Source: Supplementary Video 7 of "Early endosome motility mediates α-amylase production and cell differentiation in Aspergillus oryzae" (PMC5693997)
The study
The authors label early endosomes and other organelles with EGFP markers in living A. oryzae hyphae and delete Aohok1, which encodes a Hook homolog, a putative linker between early endosomes and motor proteins. They ask what this linker and early endosome movement do in the cell.

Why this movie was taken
It is the peroxisome recording in the Aohok1 deletion strain; a separate movie shows the control strain. Peroxisomes are labelled with EGFP-PTS1, shown as white on black. It is a single panel showing a hypha lengthwise; no cell outline is shown and the frames do not label which end is the tip. Conidia were grown in a glass-base dish at 30 °C for about 20 h and imaged on a confocal microscope with a 100× objective. The printed clock runs from 0 to 9.96 s over 84 frames, about 0.12 s apart. Scale bar 25 µm.

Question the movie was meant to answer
How are peroxisomes distributed along a hypha without AoHok1, and how, if at all, do they move?

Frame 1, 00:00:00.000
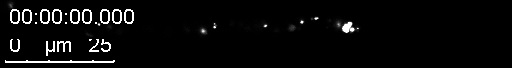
Peroxisomes are small, single-membrane organelles that oxidise fatty acids and handle hydrogen peroxide. EGFP-PTS1 carries the targeting signal that gets proteins imported into their matrix, so each spot is one peroxisome or a tight group of them. In a hypha, organelles are spread over long distances along microtubules, with kinesins and dynein as the main long-range motors. In Aspergillus nidulans and Ustilago, many moving peroxisomes do not recruit motors themselves but hitchhike on early endosomes, which Hook proteins couple to dynein and kinesin-3 (PMC5176036). Deleting Aohok1 should therefore test whether peroxisome spreading in A. oryzae depends on that coupling.

At the start, the peroxisomes are very unevenly distributed. A bright cluster, about 3 µm across, sits near one end of the labelled stretch, while only a handful of sharp, separate puncta are scattered over the tens of micrometres behind it, several of them alone or in pairs. Fainter, blurred signals lie among them and just behind the cluster; these are probably peroxisomes out of focus, so the stretch is less empty than the sharp puncta suggest. The cluster is saturated, so its members cannot be counted. It probably marks the hyphal tip, since loss of Hook in A. nidulans leaves peroxisomes piled up there, but no cell outline confirms this. A single frame cannot show whether any of these peroxisomes is moving.

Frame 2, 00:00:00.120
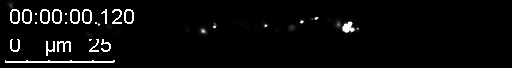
The peroxisomes essentially hold their positions over this 0.12 s. The scattered puncta behind the cluster stay where they were, and the cluster remains in place with only a slight change in its saturated outline, which could be local jostling of its members or just detector noise.

This is too short to call them immobile. Early endosomes in other filamentous fungi run at roughly 2–3 µm/s, so a peroxisome riding on one would advance only about 0.3 µm between these frames, close to the width of a punctum. The stillness fits a loss of motor-driven carriage, but most peroxisomes are also stationary at any instant in wild-type A. nidulans, where only a small fraction run at once.

One more peroxisome lies far behind the cluster, beside the clock's decimal point, and also stays put. The sparse population therefore reaches nearly 60 µm back, and the printed text may hide others.

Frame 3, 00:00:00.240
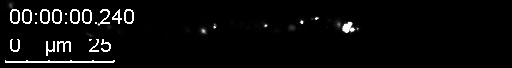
The peroxisomes again hold their positions, both in the cluster and along the sparse stretch behind it. The remote peroxisome beside the clock's decimal point has not shifted measurably, and a faint, blurred signal a few micrometres from it, probably a peroxisome out of focus, also stays in place.

With 0.24 s now elapsed, a peroxisome carried steadily at 2–3 µm/s would have advanced about 0.5–0.7 µm, roughly a punctum's width and enough to notice. None of the resolvable puncta has made such a run. Movement inside the saturated cluster could still go unseen, and its slight edge changes are no more than flicker.

This fits peroxisomes that lack a moving carrier, but it could equally be the pause between infrequent runs. Telling these apart needs the longer record and the control strain.

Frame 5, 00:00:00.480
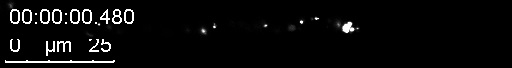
The peroxisomes still show no directed transport. The scattered puncta, the close pair and the remote peroxisome near the clock all keep their places, and the cluster keeps its lobed shape. By 0.48 s, steady carriage at 2–3 µm/s would have moved a peroxisome about 1–1.4 µm since the start, well beyond a punctum's width. Their stillness does not require tethering: organelles this size probably diffuse so slowly in crowded cytoplasm that half a second of random motion would barely show.

A small separate punctum lies about 2.2 µm beyond the cluster's centre, on the side away from the sparse stretch, and also stays put. If that end is the tip, the cluster sits slightly behind the extreme apex. Faint signals also lie more than 70 µm behind the cluster, so the earlier 60 µm limit applies only to sharp puncta; these could be out-of-focus peroxisomes or belong to another hypha.

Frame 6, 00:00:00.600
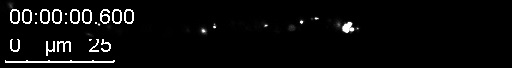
The peroxisomes remain in place, in both the cluster and the sparse stretch behind it. The remote peroxisome beside the decimal point has not moved, and the blurred signal near it has only dimmed slightly, which is within flicker. No run has appeared in 0.6 s, time for a steadily carried peroxisome to cover about 1.2–1.8 µm.

The puncta also show no shared drift along the hypha, so there is no sign of fast bulk cytoplasmic flow carrying them over this interval. Slower flow would go unnoticed, as would tip extension, which probably amounts to hundredths of a micrometre or less in this time. The cluster's persistence therefore says nothing yet about whether it keeps up with a growing tip. The stillness still fits loss of early endosome-borne carriage, but infrequent runs remain possible.

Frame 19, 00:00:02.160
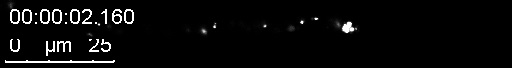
The peroxisomes shift only locally, and the small one beyond the cluster moves most: it edges about 0.4 µm toward the cluster, mainly between about 1.7 and 1.9 s, as a single spot that can be followed throughout. Every resolvable punctum in the sparse stretch is still there, with offsets of only about 0.1–0.2 µm, near the measurement limit. Steady carriage at 2–3 µm/s would have covered 3–5 µm in this 1.56 s. Movements this small suit slow, probably confined, random jostling in crowded cytoplasm. In Ustilago such jostling is not purely thermal: it needs ATP and is enhanced by passing early endosomes (PMC4895713), so without AoHok1 it might be weaker than normal. One peroxisome toward the rear has become dimmer and softer, probably by tilting or drifting slightly out of focus; bleaching alone would not blur it.

The cluster neither sheds nor gains a visible peroxisome, so its members may be held together or simply lack a carrier to take them rearward. The blurred signal near the clock keeps alternating between compact and elongated without travelling. With fewer than ten sharp puncta outside the cluster, and few peroxisomes running at once even in wild-type A. nidulans, two seconds without a run is still weak evidence of lost transport.

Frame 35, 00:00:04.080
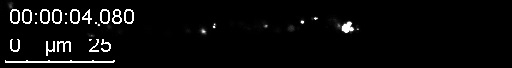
The peroxisomes continue to jiggle in place without any long-range transport. Over these 1.92 s, steady carriage at 2–3 µm/s would have covered about 4–6 µm, yet the remote peroxisome, the close pair and the other sharp puncta all remain within roughly 0.3 µm of their earlier places. The small peroxisome beyond the cluster has moved back out by about 0.35 µm, close to where it started, and such an out-and-back path suits confined diffusion. One mid-stretch peroxisome has dimmed while the softened rear one is sharper again, supporting movement through the focal plane rather than bleaching for the latter.

The blurred signal near the clock now looks like two neighbouring peroxisomes about 0.7 µm apart, not the single one I suggested earlier: the one farther from the cluster fades while the nearer one brightens, so brightness shifts between them without travel.

The cluster still releases no visible peroxisome, although its lobes shift slightly. Four seconds without a run fits lost Hook-dependent carriage better than before, but rare runs remain possible.

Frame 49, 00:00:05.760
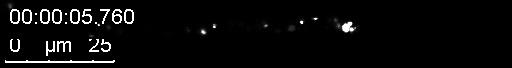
The peroxisomes still only wander locally, and the clearest mover shows it. The small peroxisome beyond the cluster, which had returned outward by 4.08 s, again sits roughly 0.4 µm closer to the cluster. Repeated short reversals like this suit confined diffusion better than motor-driven carriage, which would be expected to continue in one direction, although a brief tug by a motor is possible.

Behind the cluster, one of the faint, blurred signals about 3.5 µm from its centre brightens and sharpens over roughly half a second, peaking at about 4.9 s, and then softens without travelling. It is probably a peroxisome moving through the focal plane, so the accumulation extends beyond its saturated core.

Steady carriage at 2–3 µm/s would have covered about 3.4–5 µm in these 1.68 s, yet the remote peroxisome and the other sharp puncta keep their places within about 0.2 µm. The members of the close pair, about 0.7 µm apart for the first 3.5 s, now lie only about 0.5 µm apart. The notch between the cluster's two outer lobes deepens from about 5 s, so its members rearrange, but none leaves.

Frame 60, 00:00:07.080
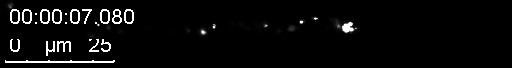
The peroxisomes remain without long-range transport, neither leaving the cluster nor joining it. Steady carriage at 2–3 µm/s would have covered about 2.6–4 µm in these 1.32 s, yet the remote peroxisome and the sharp puncta behind the cluster keep their places within about 0.2 µm. The cluster's lobes shift only slightly, so its members probably jostle locally.

The uneven distribution may therefore have built up much more slowly than this recording can show. In Ustilago, early endosome movement stirs and spreads peroxisomes, and without it a slow actin- and myosin-5-dependent drift of about 0.0004 µm/s gathers them toward the tip over hours (PMC4895713). A similar imbalance could explain this cluster; drift that slow would cover only a few thousandths of a micrometre in this recording, so its absence here says nothing.

The small peroxisome beyond the cluster remains a single spot close to the cluster, so its earlier shift was real local movement. Just behind the cluster, the signal that had sharpened fades again while its neighbour, nearer the cluster, brightens, as expected for peroxisomes bobbing through the focal plane. In the blurred pair near the clock, the member farther from the cluster has almost vanished and the other has dimmed, probably also by leaving focus.

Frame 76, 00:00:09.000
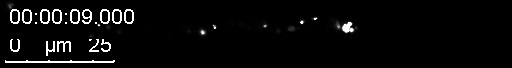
The peroxisomes end this interval as they began it, jostling locally with no net transport. Steady carriage at 2–3 µm/s would have covered about 4–6 µm in these 1.92 s, yet every sharp punctum stays within about 0.2 µm. The small peroxisome beyond the cluster fades to about a third of its brightness, mostly after 8 s, without travelling. Other peroxisomes do not fade with it, so it has probably sunk out of focus rather than bleached.

The close pair has turned by roughly 20°, its members now lying obliquely to each other, but it has not come apart. They may be tethered or the product of a recent division, though two unattached, slowly diffusing peroxisomes could also stay this close. The cluster's lobes on its outer side have separated a little more clearly and remain so, which suggests real rearrangement among its members, but none leaves.

About seven sharp peroxisomes watched for 9 s give roughly 60 peroxisome-seconds. If about 5% ran at any moment, as reported in Ustilago (PMC5176036), about 3 s of running would be expected. Wild-type A. nidulans peroxisomes run about 4 µm at 1.7 µm/s (PMC9882315), a little over 2 s each, so this is only one or two runs. Seeing none fits lost Hook-dependent carriage but could still be chance.

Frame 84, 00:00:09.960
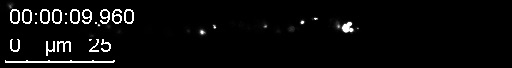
The peroxisomes finish the recording without long-range transport. Steady carriage at 2–3 µm/s would have covered about 2–3 µm in this 0.96 s, yet the remote peroxisome and the sharp puncta behind the cluster stay within about 0.2 µm. Even the largest wanderer among these, the bright one toward the rear, has crept only about 0.4 µm since the start. The close pair remains together and the cluster keeps its lobes, losing and gaining no visible member. The small peroxisome beyond the cluster brightens again and moves about 0.4 µm outward, back to where it began, so it has shuttled within the same half-micrometre throughout.

The uneven distribution is stronger evidence than the missing runs, because it reflects transport over much longer times. Without AoHok1, early endosomes probably cannot redistribute peroxisomes, leaving many gathered at the presumed tip and few behind. Confirming this needs the control strain, more hyphae and directly tracked early endosomes.

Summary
Peroxisomes import EGFP-PTS1 into their matrix, so each spot marks one peroxisome or a tight group. In other filamentous fungi, many moving peroxisomes ride on early endosomes, which Hook proteins link to dynein and kinesin-3. In this Aohok1 deletion hypha, a saturated cluster about 3 µm across lies near one end, probably the tip. Only about seven sharp peroxisomes are scattered behind it, the farthest nearly 60 µm away, with several faint, out-of-focus ones between them.

This layout, present at 0 s, persisted to 9.96 s. Scattered peroxisomes jostled locally, none shifting more than about half a micrometre, and none made a run. The small peroxisome beyond the cluster moved inward about 0.4 µm by 2.16 s, out again by 4.08 s, in by 5.76 s and out by 9.96 s. Blurred peroxisomes behind the cluster and near the clock brightened and faded in place, probably bobbing through the focal plane. One close pair drew together from about 0.7 to 0.5 µm and then turned, and the cluster's outer lobes separated slightly without visibly losing or gaining a member. Loss of AoHok1 probably prevents early endosomes from redistributing peroxisomes, but the clustering itself happened before recording began.

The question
The movie answers this largely, for one hypha. Without AoHok1, peroxisomes are concentrated in one terminal cluster with few behind it: at 0 s, at least 60% of the labelled signal outside the clock area lies within 5 µm, and the pattern is unchanged at 9.96 s. Following each resolvable punctum through all frames shows only short, local displacements.

The control recording differs in both respects. Its peroxisomes are spread over about 70 µm, with only about 20% of the signal in the brightest 5 µm. One runs about 16 µm in 4.7 s (roughly 3.4 µm/s), and a few others make excursions of 2–3 µm. Most control peroxisomes stay put as well, so the absence of runs among seven sharp puncta is weaker evidence than the changed distribution. In the recording of early endosomes in the same deletion strain, their bright accumulation caps the visible end of the hypha, which supports reading this cluster as the tip.

The movie does not show the cell outline, exclude rare runs, or show whether members of the saturated cluster are still. One hypha per strain cannot prove that deletion causes the pattern, and nothing here shows directly that early endosomes are the missing carrier.

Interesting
First, the jostling itself looks weaker without AoHok1. Over 2 s, six scattered peroxisomes here shift by about 0.1 µm, against about 0.16–0.4 µm for eight non-running peroxisomes in the control. In Ustilago, moving endosomes stir the cytoplasm and enhance peroxisome diffusion (PMC4895713), so lost stirring could explain this. It is one hypha each and focus differs, so it is a lead. Tracking many hyphae, with and without ATP depletion or nocodazole, would test it.

Second, the cluster stays compact for 10 s while its lobes shift. Its peroxisomes may be held by actin, myosin-5 or adhesion, or may simply diffuse slowly. Cohesion is clear, its mechanism a guess. Depolymerising actin or photobleaching part of the cluster at lower exposure would test it.

Third, a few peroxisomes remain tens of micrometres behind the cluster. They may have been left behind as the tip grew, formed locally, or moved by a Hook-independent route. Some may even be linked to Woronin bodies, which derive from peroxisomes; in A. nidulans these pile up at the tip without HookA but still reach septa (PMC9882315). Their presence is clear, but their origin is speculative. Hours-long imaging with photoconvertible PTS1, a Hex1 marker and a septum stain would separate these.

